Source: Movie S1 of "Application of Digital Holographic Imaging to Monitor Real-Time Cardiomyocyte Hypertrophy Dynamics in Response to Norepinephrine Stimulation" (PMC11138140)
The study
The authors isolate heart cells from 1- to 3-day-old rat pups, culture them in serum-free medium with or without 10 µM norepinephrine, and test whether a Holomonitor M4 digital holographic microscope can follow the surface area and optical volume of single cardiomyocytes over time.

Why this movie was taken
It is the untreated control (no norepinephrine), to be compared with a treated culture filmed the same way. Imaging is live and label-free, at 37 °C and 5% CO2. The view is a tilted three-dimensional reconstruction of one field; colour and relief show optical thickness, from black (0 µm) through blue, purple and orange to yellow (10 µm). The culture contains cardiomyocytes and other heart cells; there is no marker, and the authors take the larger, thicker cells as cardiomyocytes. One image every 20 min for 24 h (73 frames); no clock is printed. The scale bar runs to 200 µm.

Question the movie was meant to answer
How do the shape, thickness and position of the different cells in an untreated culture behave over 24 h?

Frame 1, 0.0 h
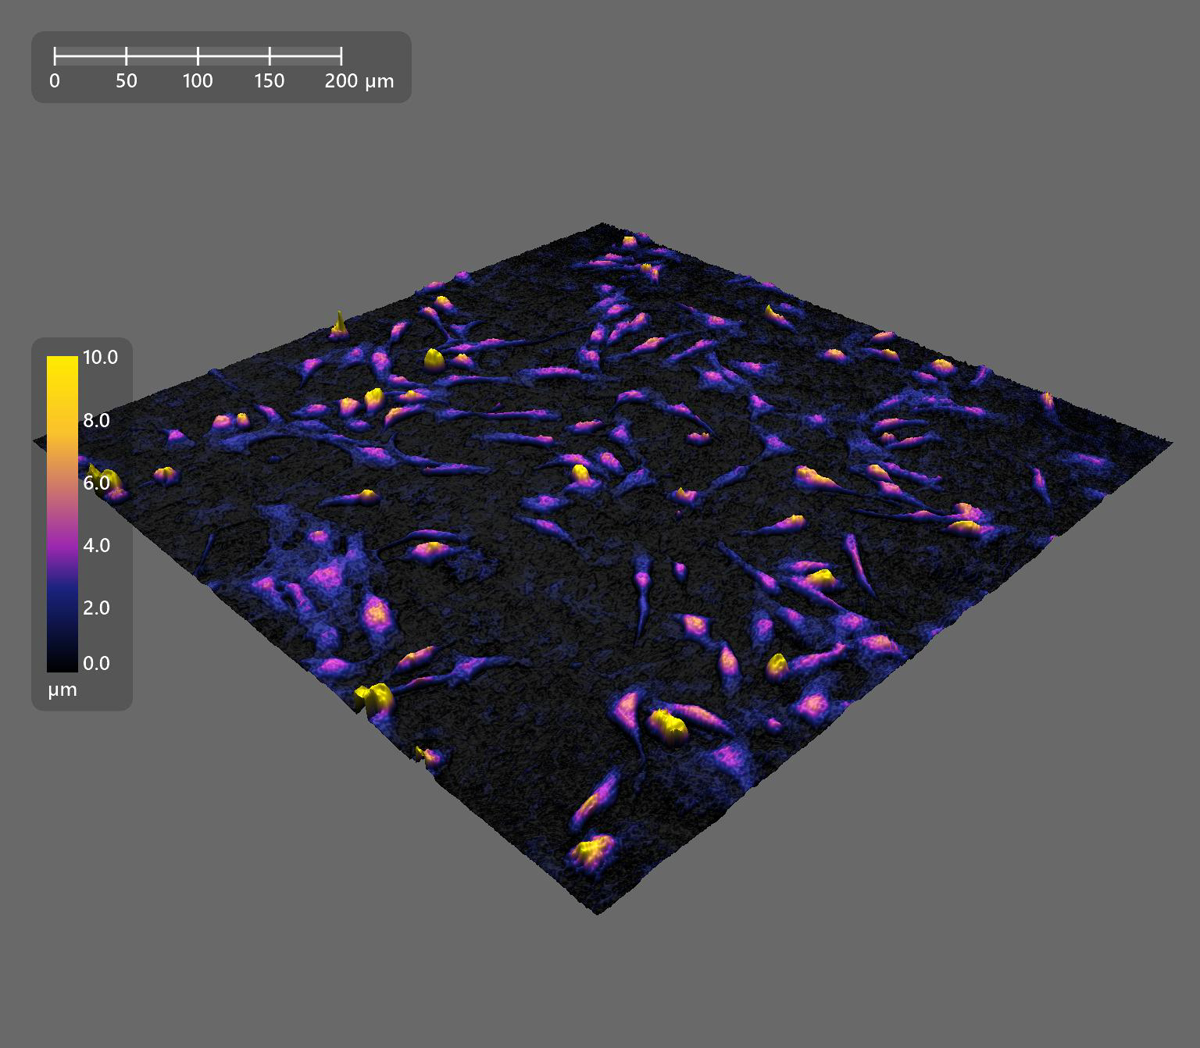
This is a mixed primary culture from newborn rat heart: cardiomyocytes, packed with myofibrils and mitochondria, alongside non-muscle cells that are probably mostly fibroblasts. Cells grip the dish through integrin adhesions; actin-driven protrusion spreads them, and actomyosin tension sets their shape. In other work, rat cardiomyocytes begin to leave the cell cycle around postnatal day 4 and then grow mainly by enlarging (PMC4334650), so cells from 1- to 3-day-old pups may still divide a little. Norepinephrine enlarges such cells in culture (PMC4295334), while fibroblasts remain motile and can divide. Without serum or norepinephrine, both growth drives should be weak, so this control asks how much the cells move and reshape on their own. The signal is phase delay, so it reports physical thickness together with how densely the cytoplasm is packed.

At the start the cells are attached but sparse, with bare substrate between them and some chains and clusters in contact. Many are spindles with long, thin processes and a body about 3–5 µm thick, a polarised form typical of migratory fibroblasts. Others spread into thin sheets that rise centrally, probably over the nucleus. A minority are compact and reach the 10 µm limit of the scale; these may be cardiomyocytes, but rounded dividing, dying or poorly attached cells would look similar. One frame cannot separate these, nor show beating.

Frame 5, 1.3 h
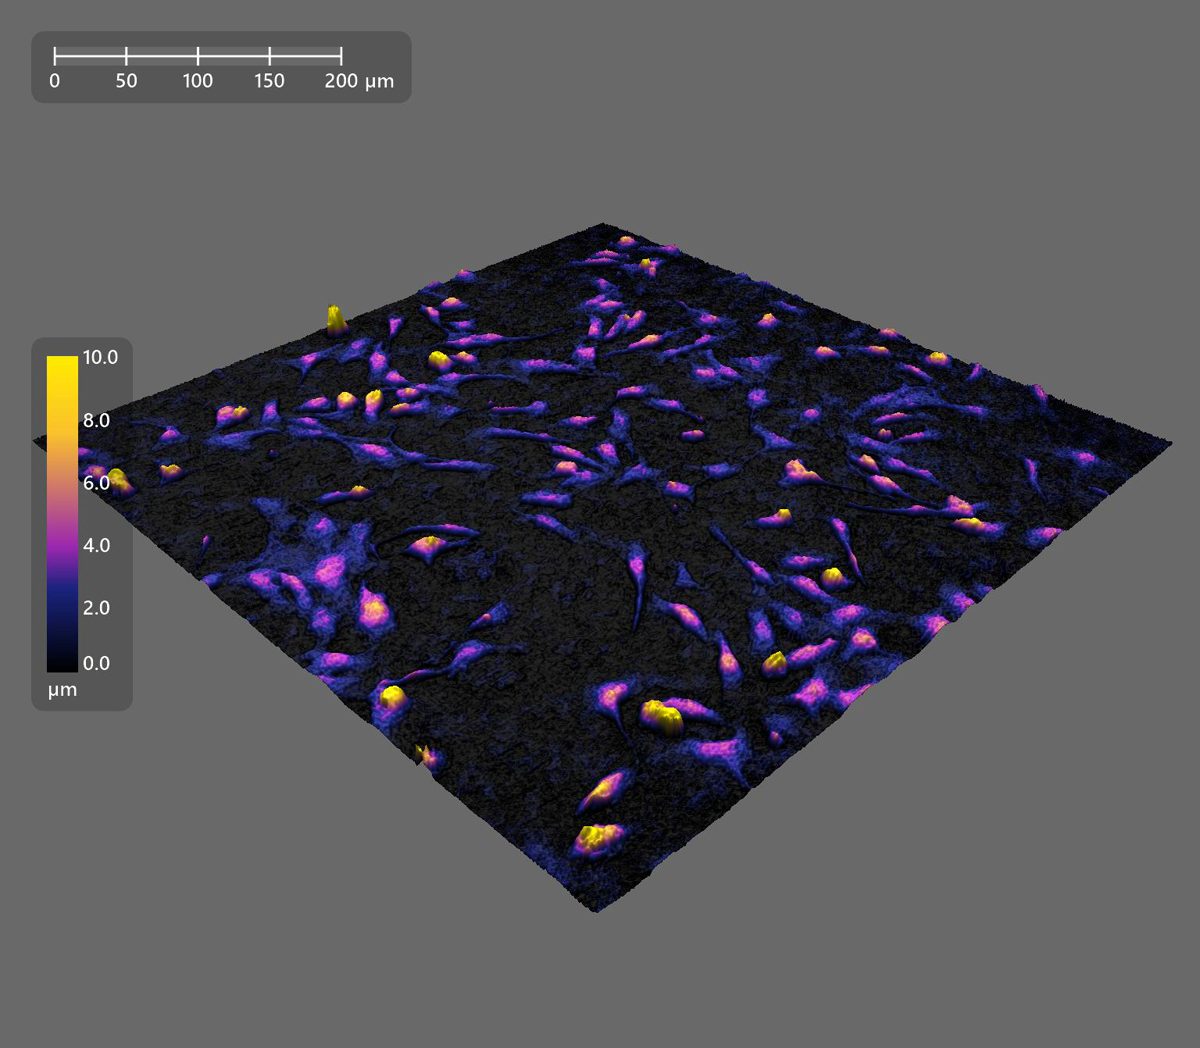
The non-muscle-like cells are actively remodelling their adhesions and cytoskeleton, while the thickest cells mostly hold their ground. The clearest case is a small compact cell beside an isolated spindle: it stays tall until 0.7 h, then by 1.0 h has flattened into a thin patch that becomes angular by 1.3 h. Spreading this fast probably combines new integrin contacts, actin protrusion and release of cortical tension. The drop in height need not mean lost mass, because the same cytoplasm covers more substrate.

Nearby, a plump cell gradually stretches into a spindle, and a teardrop-shaped cell broadens at its body as its long tail becomes thinner and shorter, consistent with weakening rear adhesions and myosin-driven retraction. The large thick pair beside it barely moves and stays near 10 µm. That fits firmly anchored, myofibril-rich cardiomyocytes, but does not prove it. Another thick cell becomes more compact, so thickness here also tracks rounding. Shape change clearly does not require added norepinephrine.

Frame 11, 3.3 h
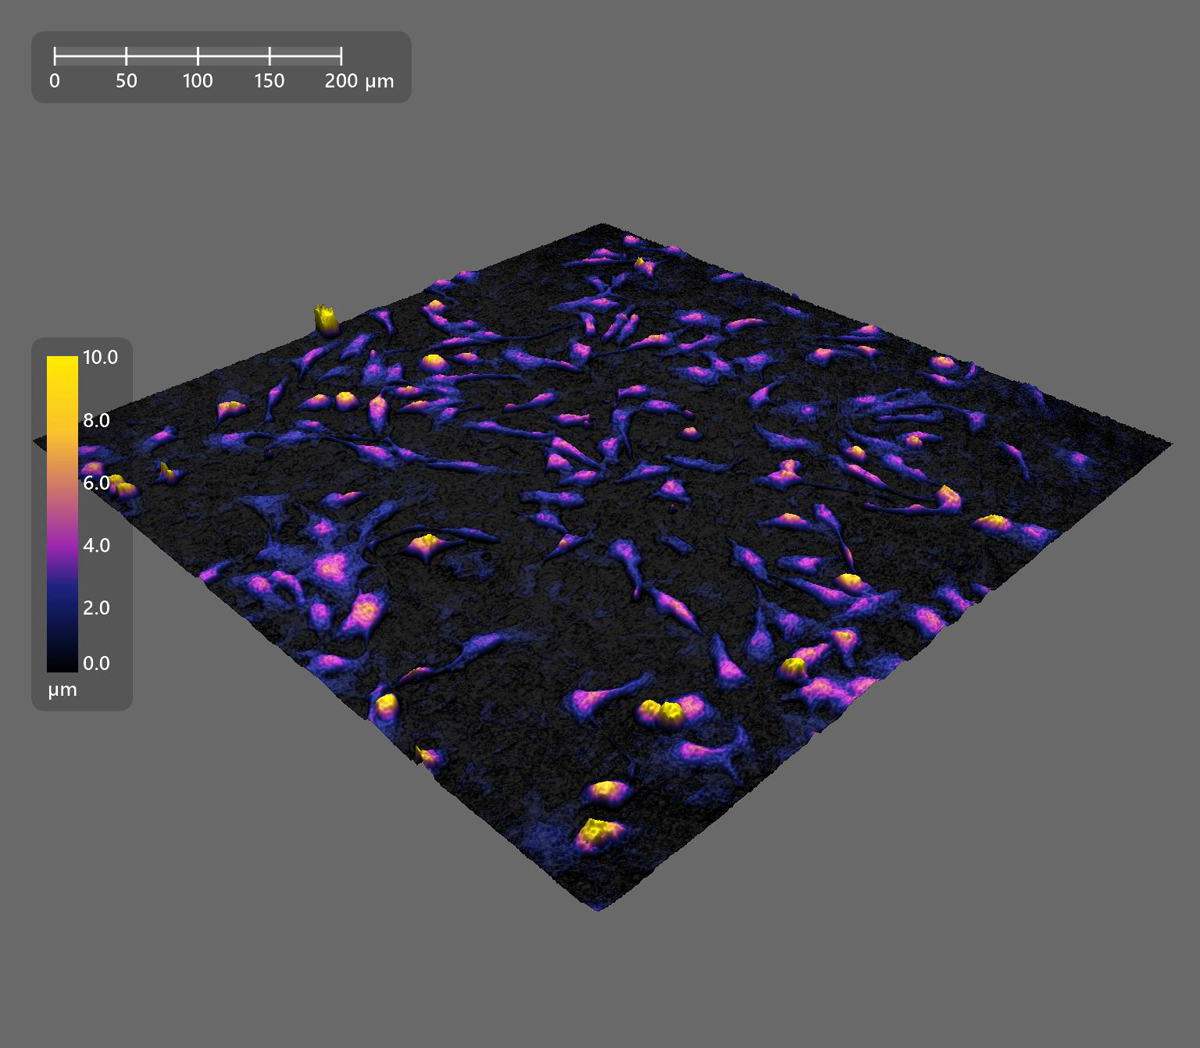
Migration now dominates. A small, thin cell near the isolated spindles runs through a clear crawling cycle: it stretches into a long leading process by 2.0 h, moves its body forward as the rear shortens, and is compact by 2.7 h beside another spindle, tens of micrometres away. Actin protrusion, new front adhesions and myosin-driven rear release probably drive this. It is brisk for a fibroblast, so another motile non-muscle cell is possible. The isolated spindle also shortens its tail while its body broadens, and the teardrop cell beside the thick pair repolarises, sending out a new process. The patch-like cell stays thin, so its earlier spreading was sustained.

The thick pair stays near 10 µm and in place, but its two bodies become rounder and more distinct. Two other thick cells shift steadily by roughly a body width, crawling or pulled by neighbours, so the earlier link between thickness and immobility holds only for some cells. No division is evident.

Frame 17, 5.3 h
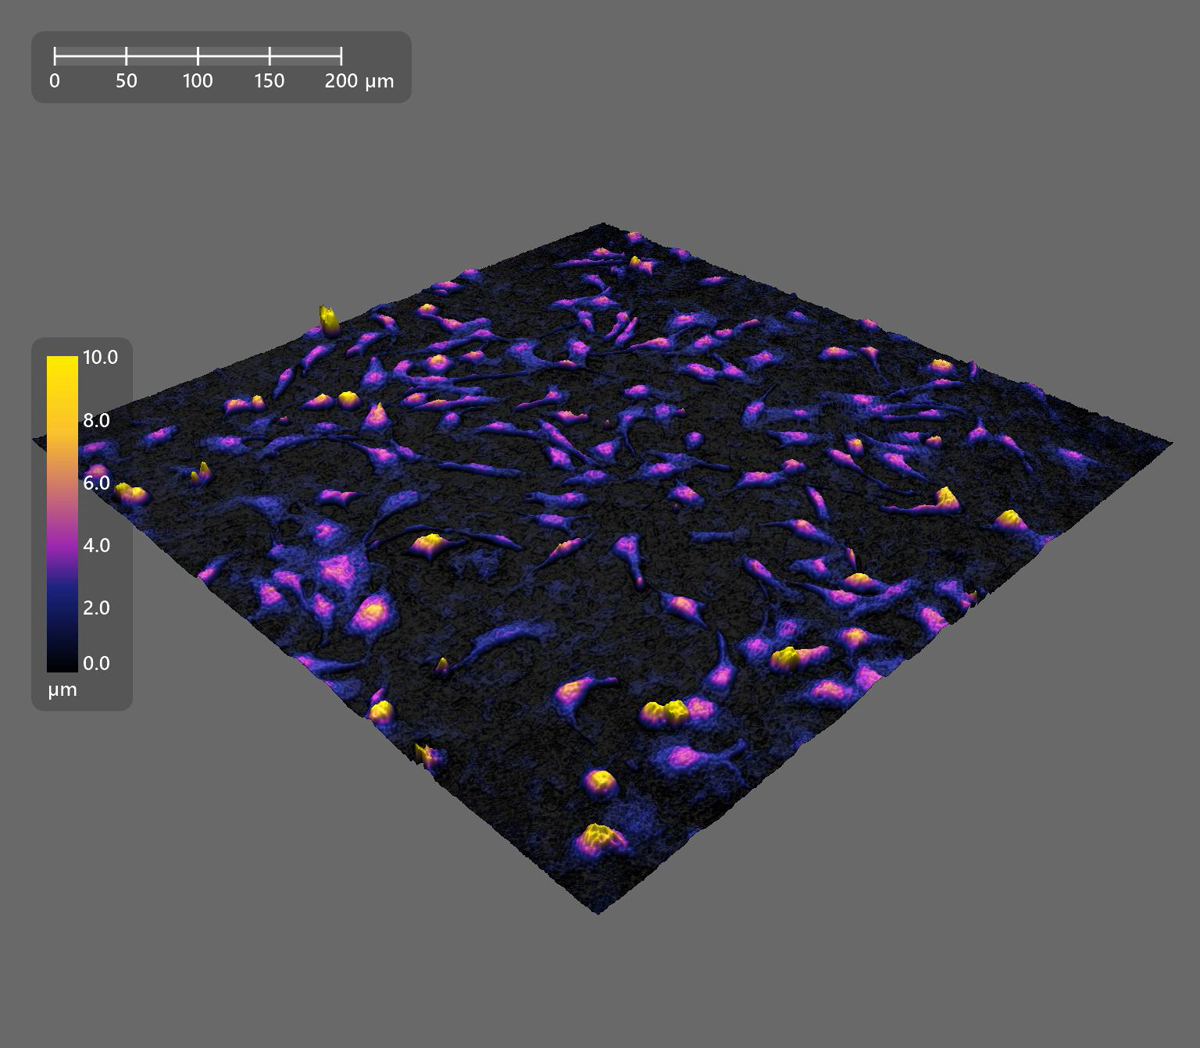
The non-muscle-like cells keep repolarising rather than travelling steadily, so protrusion and retraction often cancel out. The small crawling cell in the sparse centre stretches thin by 4.0–4.3 h, then draws its mass back and is short and thicker by 5.0 h, near where it started, probably because its new adhesions failed to hold against actomyosin pull. The plump cell that had stretched into a spindle shortens again. A cell behind the thick pair extends a curved process toward it; contact is not certain. The teardrop cell beside the pair shortens its process and spreads another edge.

Other cells round up. A thin cell at one spindle's tip collapses by 4.3 h into a tiny, dense body and stays so, suggesting detachment or death. A thick, initially elongated cell between the thick pair and the near corner gradually loses its spread margin and becomes a dome, rising from about 7.5 to 9 µm, consistent with weakened adhesion.

The thick pair remains anchored. Elsewhere, one thick body resolves into two around 5.0 h: possibly division, but equally two touching cells separating.

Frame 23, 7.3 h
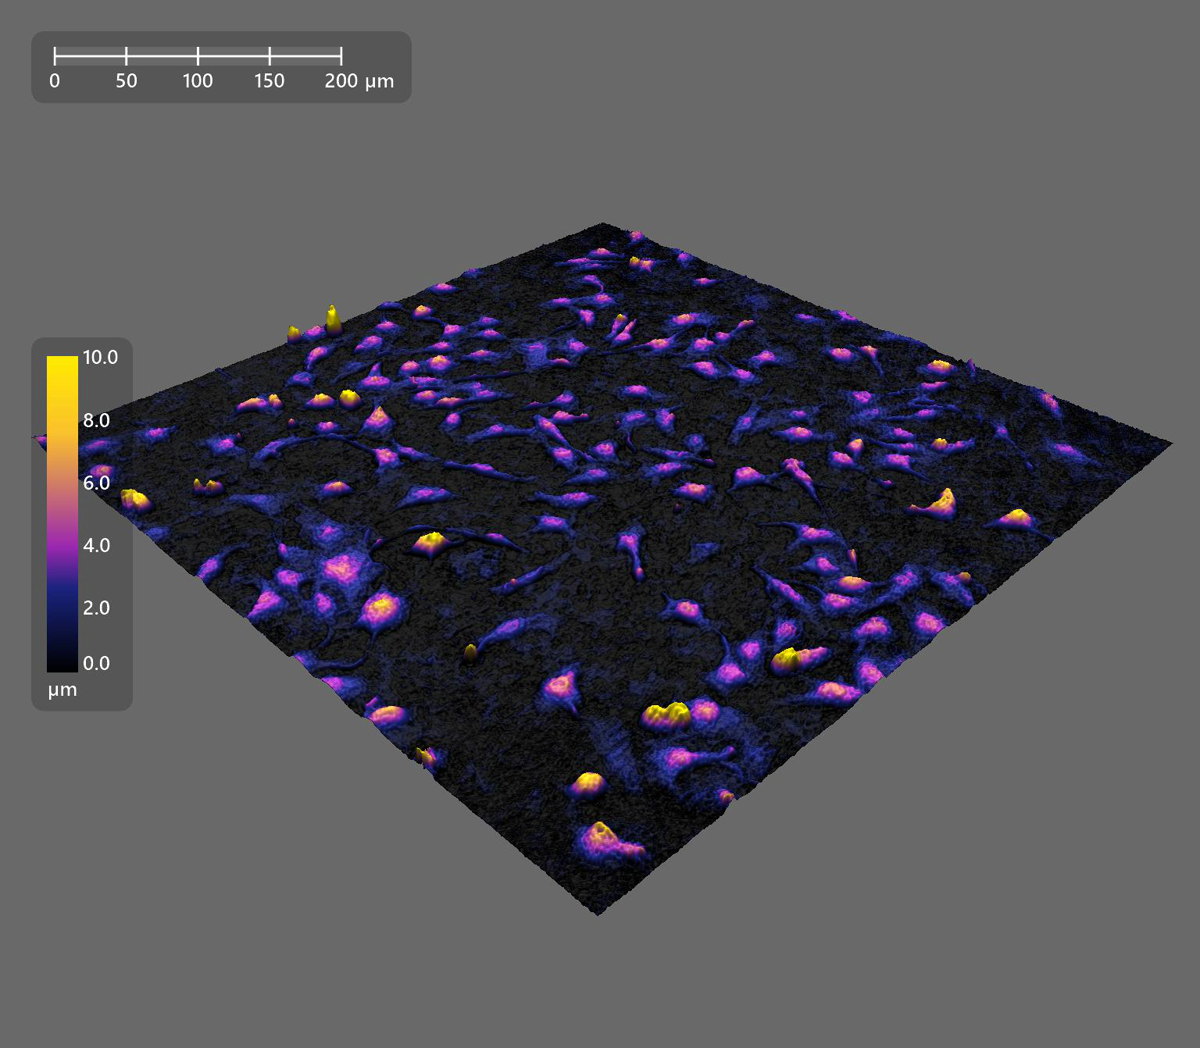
The non-muscle-like cells keep testing the substrate, extending a process and withdrawing it when it fails to hold. The teardrop cell near the thick pair loses its side process by 5.7 h and points a short tip the opposite way to its next protrusion. By 6.3 h it has sent a long thin process toward the near-corner cells, then draws this in and is compact and angular by 7.3 h. Actin polymerisation probably drives the extension and actomyosin the recoil. The small crawling cell stretches again by 5.7 h, flattens into a patch around 6.3–7.0 h and re-elongates. A very thin, sheet-like cell advances from the near corner into the open substrate. Across the field long spindles are becoming scarcer, so withdrawal is winning over stretching in many cells.

A tall cell can also spread again. One at the near left edge becomes lower and broader from about 6.7 h, and the thick cell nearest the corner pushes out a lobe and drops from about 9 to 7 µm, so both probably strengthened adhesion. The dome beside that corner cell stays round. The tiny dense body at the spindle's tip never respreads, which favours death. The thick pair stays anchored and tall.

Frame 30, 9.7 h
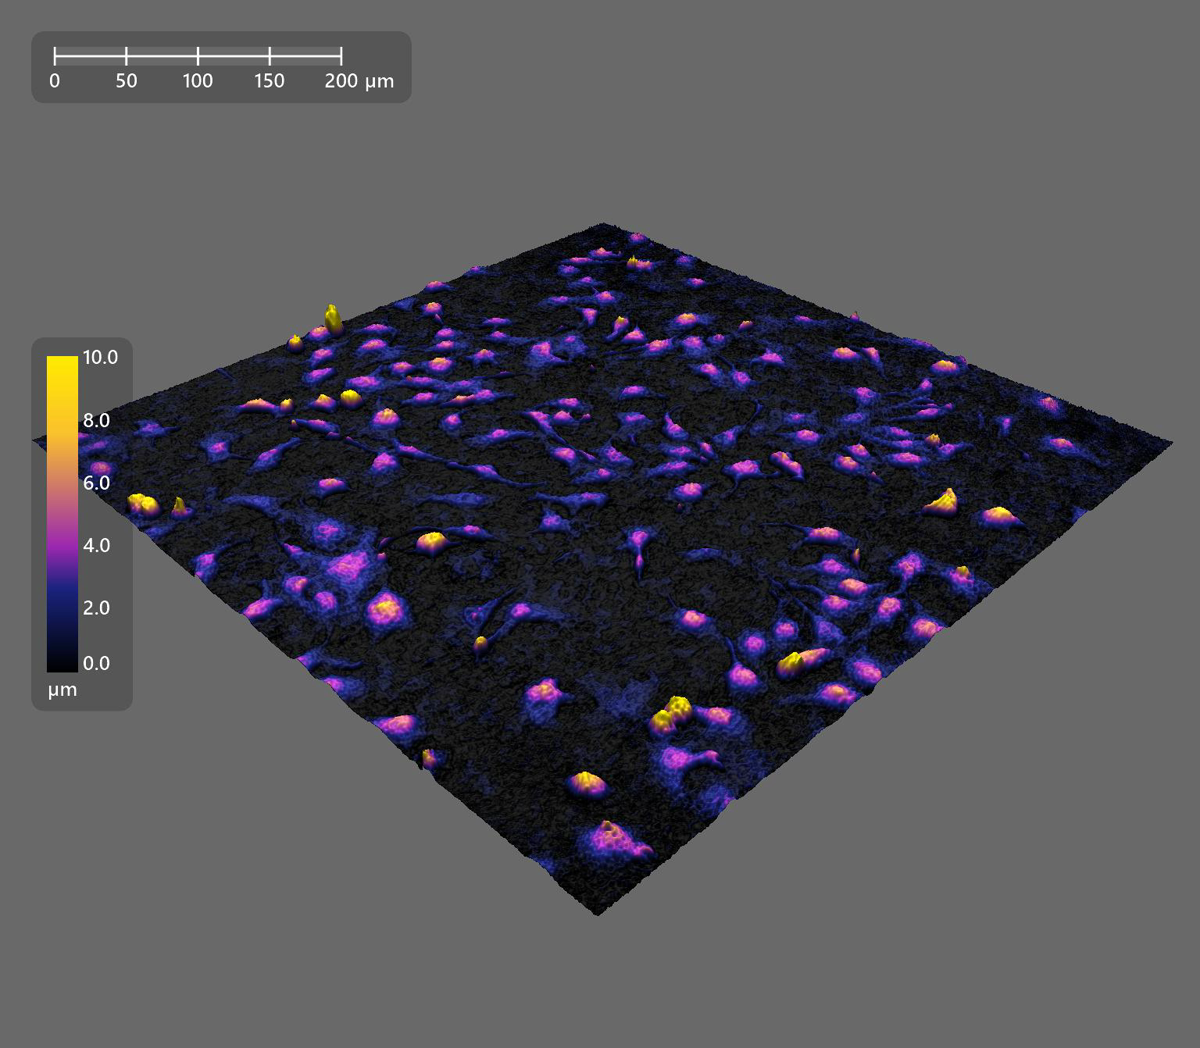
The thick pair now moves, so my description of it as firmly anchored no longer holds. It becomes a bumpier row reaching its neighbour by 8.0 h, then within one 20 min interval swings round, and from 8.3 h is a tight, obliquely oriented pair that keeps that new orientation at about 10 µm. The pair probably has weak substrate adhesion but strong mutual contact, so cortical tension or a neighbour's pull can turn it. This weakens the case for calling it cardiomyocytes from height alone.

The very thin sheet beside it glides from the near corner past the pair and settles as a patch, consistent with broad lamellipodial crawling. The small crawling cell alternately shortens and stretches, then by 9.7 h flattens into a small triangle close to the spindle that carries the tiny dense body. The very thin patch-like cell beside the isolated spindle draws out into a narrow band at 8.3–8.7 h, then loosens again, so it keeps cycling without settling. The corner cell becomes lower and broader, supporting stronger adhesion. The dense body shifts slightly with that spindle, about 35 µm from its body, probably towed by the attached process, and never respreads.

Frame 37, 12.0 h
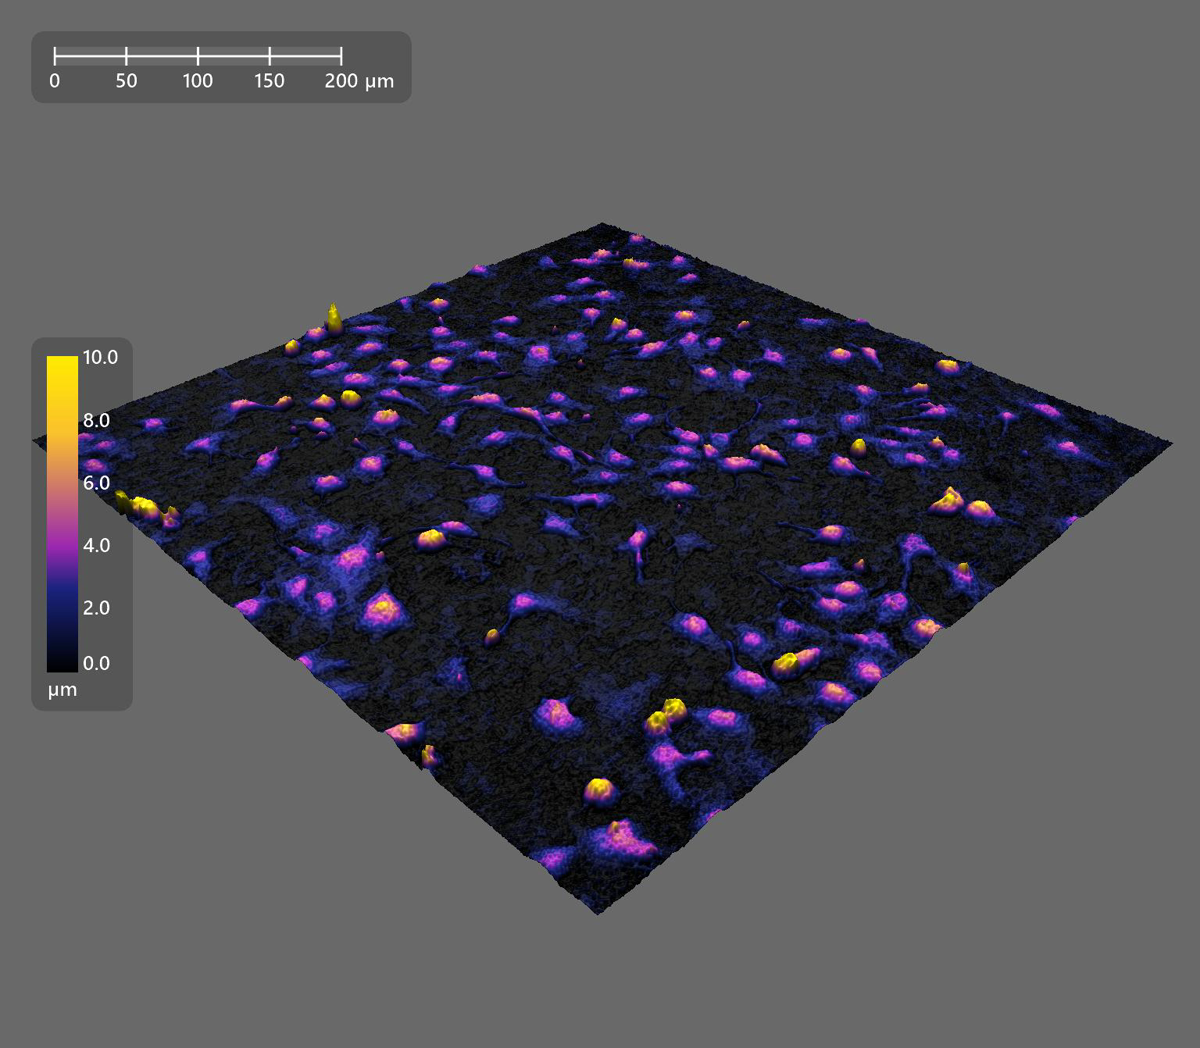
The thin, motile cells continue to trade elongated shapes for flat ones. The small crawling cell, flattened beside the tiny dense body, pulls away from about 10.3 h, crossing open substrate toward the near edge. The dense body stays at the tip of the neighbouring spindle's process. Both drift the same way by almost 10 µm while the gap between them stays near 35 µm, so the spindle, rather than the flattened cell, probably tethers and tows it. The very thin cell beside the isolated central spindle stretches until 10.3 h, then becomes a very thin triangle, and another spindle farther back broadens into a patch by 10.7 h. Both probably replaced one dominant front with several weak ones.

Rounding also continues. A cell in the crowded region becomes a tall, compact dome between 10.3 and 10.7 h and stays so to 12.0 h. Mitosis is possible, but no daughters appear, so detachment or early death remains open. The tall dome between the thick pair and the near corner draws in its base, probably through cortical contraction on weak adhesions. The thick pair keeps its mutual contact and oblique orientation.

